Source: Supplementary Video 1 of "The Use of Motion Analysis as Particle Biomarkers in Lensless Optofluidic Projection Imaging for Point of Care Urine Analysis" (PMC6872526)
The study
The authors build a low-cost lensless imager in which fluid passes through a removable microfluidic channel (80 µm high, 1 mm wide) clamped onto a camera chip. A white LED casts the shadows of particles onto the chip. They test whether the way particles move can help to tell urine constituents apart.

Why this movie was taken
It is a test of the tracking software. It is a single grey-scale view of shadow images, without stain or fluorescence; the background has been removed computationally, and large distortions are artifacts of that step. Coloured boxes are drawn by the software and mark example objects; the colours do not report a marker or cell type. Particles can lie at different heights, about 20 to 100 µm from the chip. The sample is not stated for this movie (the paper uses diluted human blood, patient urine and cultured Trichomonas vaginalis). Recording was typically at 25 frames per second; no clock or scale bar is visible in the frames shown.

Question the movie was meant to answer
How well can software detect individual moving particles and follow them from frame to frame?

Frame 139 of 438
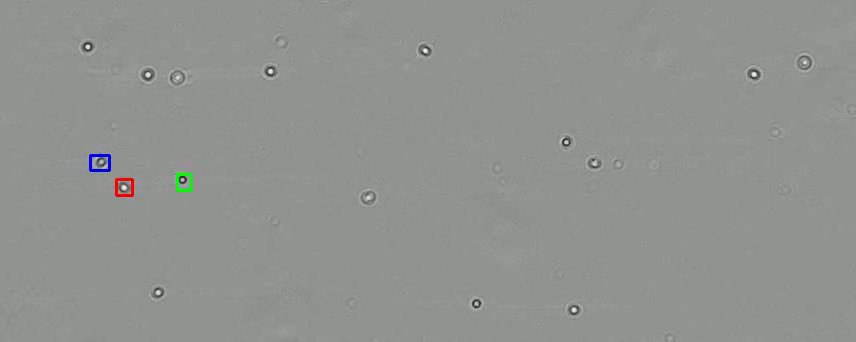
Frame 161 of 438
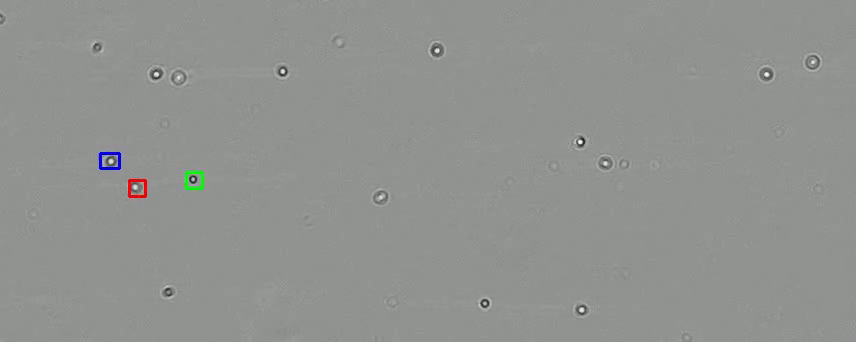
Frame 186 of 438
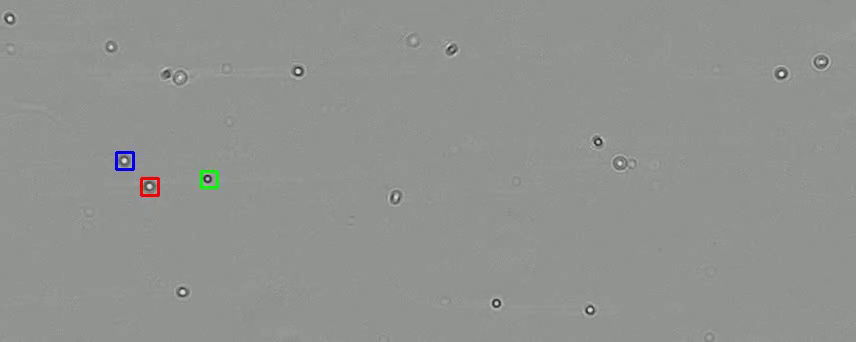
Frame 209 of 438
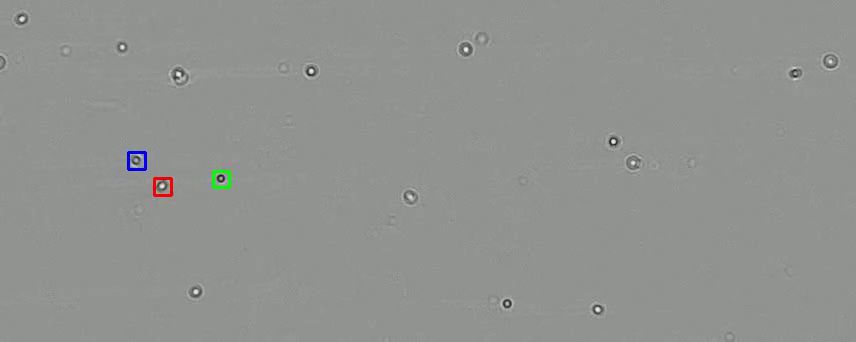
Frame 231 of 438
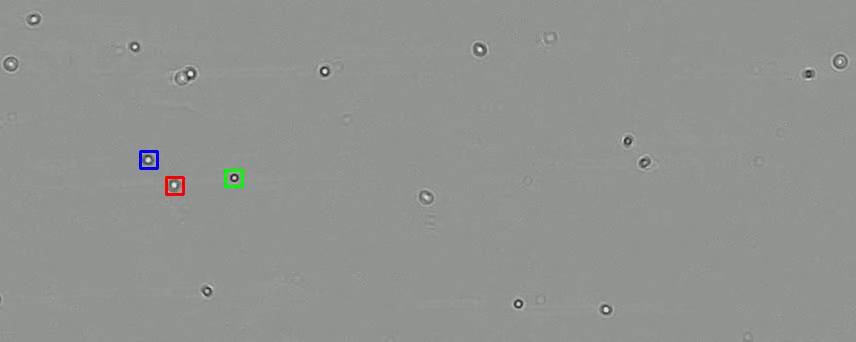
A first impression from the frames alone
The trailing cell stops gaining on its neighbour and the two travel as a pair. Seen: the lengthwise gap falls from about 36 px (500-px-wide panels) at frame 1 to about 16 at frame 139 and 6-7 near frame 276, then stays near 5-7 px to the end. The trailing cell slows (about 0.38 to 0.33-0.35 px/frame) while the leader speeds up (about 0.31 to 0.35), although most other slow cells are slowing over the same frames. Known: elsewhere in this movie cells at different heights simply pass. Inference: the two may be hydrodynamically coupled near the wall, or their heights may have converged by chance. The notes recorded the approach and the leader's quickening but not the stall.

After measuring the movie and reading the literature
Two slow cells end up moving side by side
One slow-drifting cell, probably a red blood cell, catches up with another and then stays roughly level with it, but slow cells in the same part of the channel tend to share a speed anyway, so one event cannot show that the two hold each other.

A dark-rimmed cell gains on a broader-ringed cell ahead and to one side, then stops gaining. This is one event in one movie. I followed both cells in all 175 distinct images. The approach is real: the lengthwise gap shrinks from 59 to about 8 px while the sideways gap stays near 21 px, and the trailing cell has not overtaken by frame 436.

Two details need correcting. The spacing is not held: the leader pulls away from 8 to 12 px before the gap narrows again. And other slow cells were not slowing from frame 139: the whole flow sped up by about a third around frames 140-200, in keeping with the hand injection the paper describes. Flow-corrected, both cells still change speed toward each other. Why they do is untested: height could not be measured.

Does one cell act on the other? A recheck went partly against my first reading. Steady gaps are uncommon between distant cells (5 of 74 pairs) but were seen in 3 of 3 other pairs under 100 px, and without the pair the slow population hardly converges. So nearness matters. But in a test on 20 slow cells that leaves this pair out, similar speeds extend to 100-200 px, beyond the channel height, and are no stronger below 45 px, though only five pair-windows test that range. That pattern fits cells sharing local conditions better than close contact between two cells. Nearby cells also fail to match: one pair closed from 60 to 17 px without stalling. And 5 of 10 other cells changed speed as much, three of them with no strong neighbour within 80 px.

The leader's own history is awkward for a lock. Its speed fell back to its starting value as the trailing cell drew nearer, then rose above it. The fall coincides with its passing over a faint third particle, whose effect is untested.

A weak interaction remains possible. In the dense-blood movie, cells under 30 px apart had slightly correlated speeds (r about 0.1-0.2), though crowding and repeated windows weaken this. The other two movies cannot test it.

The source paper prints three stills of this movie in which the pair closes and then sits side by side, without comment. It does describe parabolic flow, flipping cells and irregular injection, which could suffice. I favour independent speed changes within a shared local speed, at about 65%. Coupling is neither shown nor excluded, and a single pair cannot settle it.

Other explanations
1. Hydrodynamic lock between the two (about 7%). For: relative speed reaches about zero only at close range, and steadiness is concentrated among near pairs (4 of 4 under 100 px including this one). Against: the gap re-opens; the leader's gain reversed during approach; similarity is no stronger below 45 px, though only 5 pair-windows test that.
2. Weak interaction contributing without locking (about 20%). For: Video 3 pairs 8-30 px apart give r = 0.11 (12-frame windows, p = 0.008) and 0.22 (20-frame, p = 0.022). Against: windows are not independent, aggregates and double detections are not excluded, and r = 0.04 (p = 0.004) persists at 40-80 px in the 12-frame windows though not in the 20-frame ones (r = -0.08).
3. Encounter with a third, faint ring (about 5% as a main cause). The leader passes over it at f200-250 and it then sits near x = 654, coinciding with the leader's temporary slowing. Untested.
4. Flow change or tracking artefact alone (about 3%). The flow rise is real but cannot alone change the speed ratio; repeats were removed; scatter is about 1 px.
Tests that would decide: many isolated close approaches, with height measured. Neither is available here.

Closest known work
Nearest opened: PMC5364477 (passages). Red cells in PDMS channels with a parabolic velocity profile; cites wall lift and cell-cell hydrodynamic interaction down to 1-2% haematocrit. Same ingredients; no pair tracking.
PMC5555679 (passages): simulated spheroids near flat or rough walls; one cell's motion changes without a neighbour. Single particles, modelled.
PMC3896385 (passages): hydrodynamic correlation of colloids near an interface decays with separation, faster near the interface. Brownian spheres, no flow.
PMC5937607 (abstract only): simulated cell trains at 18-27% haematocrit in a 10 um vessel; crowded and confined.
Eight searches surfaced no report of a dilute red-cell pair locking near a wall. What is left as new is only one unexplained event, not a demonstrated effect.

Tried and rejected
1. Withdrawn after recheck: 'the slow population converged' (carried partly by the pair and by the higher mean speed) and 'steady gaps are common at any distance' (5 of 74; of these 3 involve neither pair member). The pair also did not start at opposite extremes: trailing cell ranked 1st and leader 6th of 9; later 3rd and 4th.
2. Height from ring size: no lasting change, no ordering by speed.
3. Early-to-late log-speed change against null pairs: 18% differ at least as much, mainly through cell 22.
4. First Video 3 correlation too noisy; shuffle test weakly positive.
5. Boxed cells (11, 16, 18): track 16 entered the ten-cell mean of; boxes bias centroids. The 20-cell test includes them; without boxed and edge cells it gives the same result at 45-100 px (10 pair-windows, p < 0.001) but has no pair below 45 px.

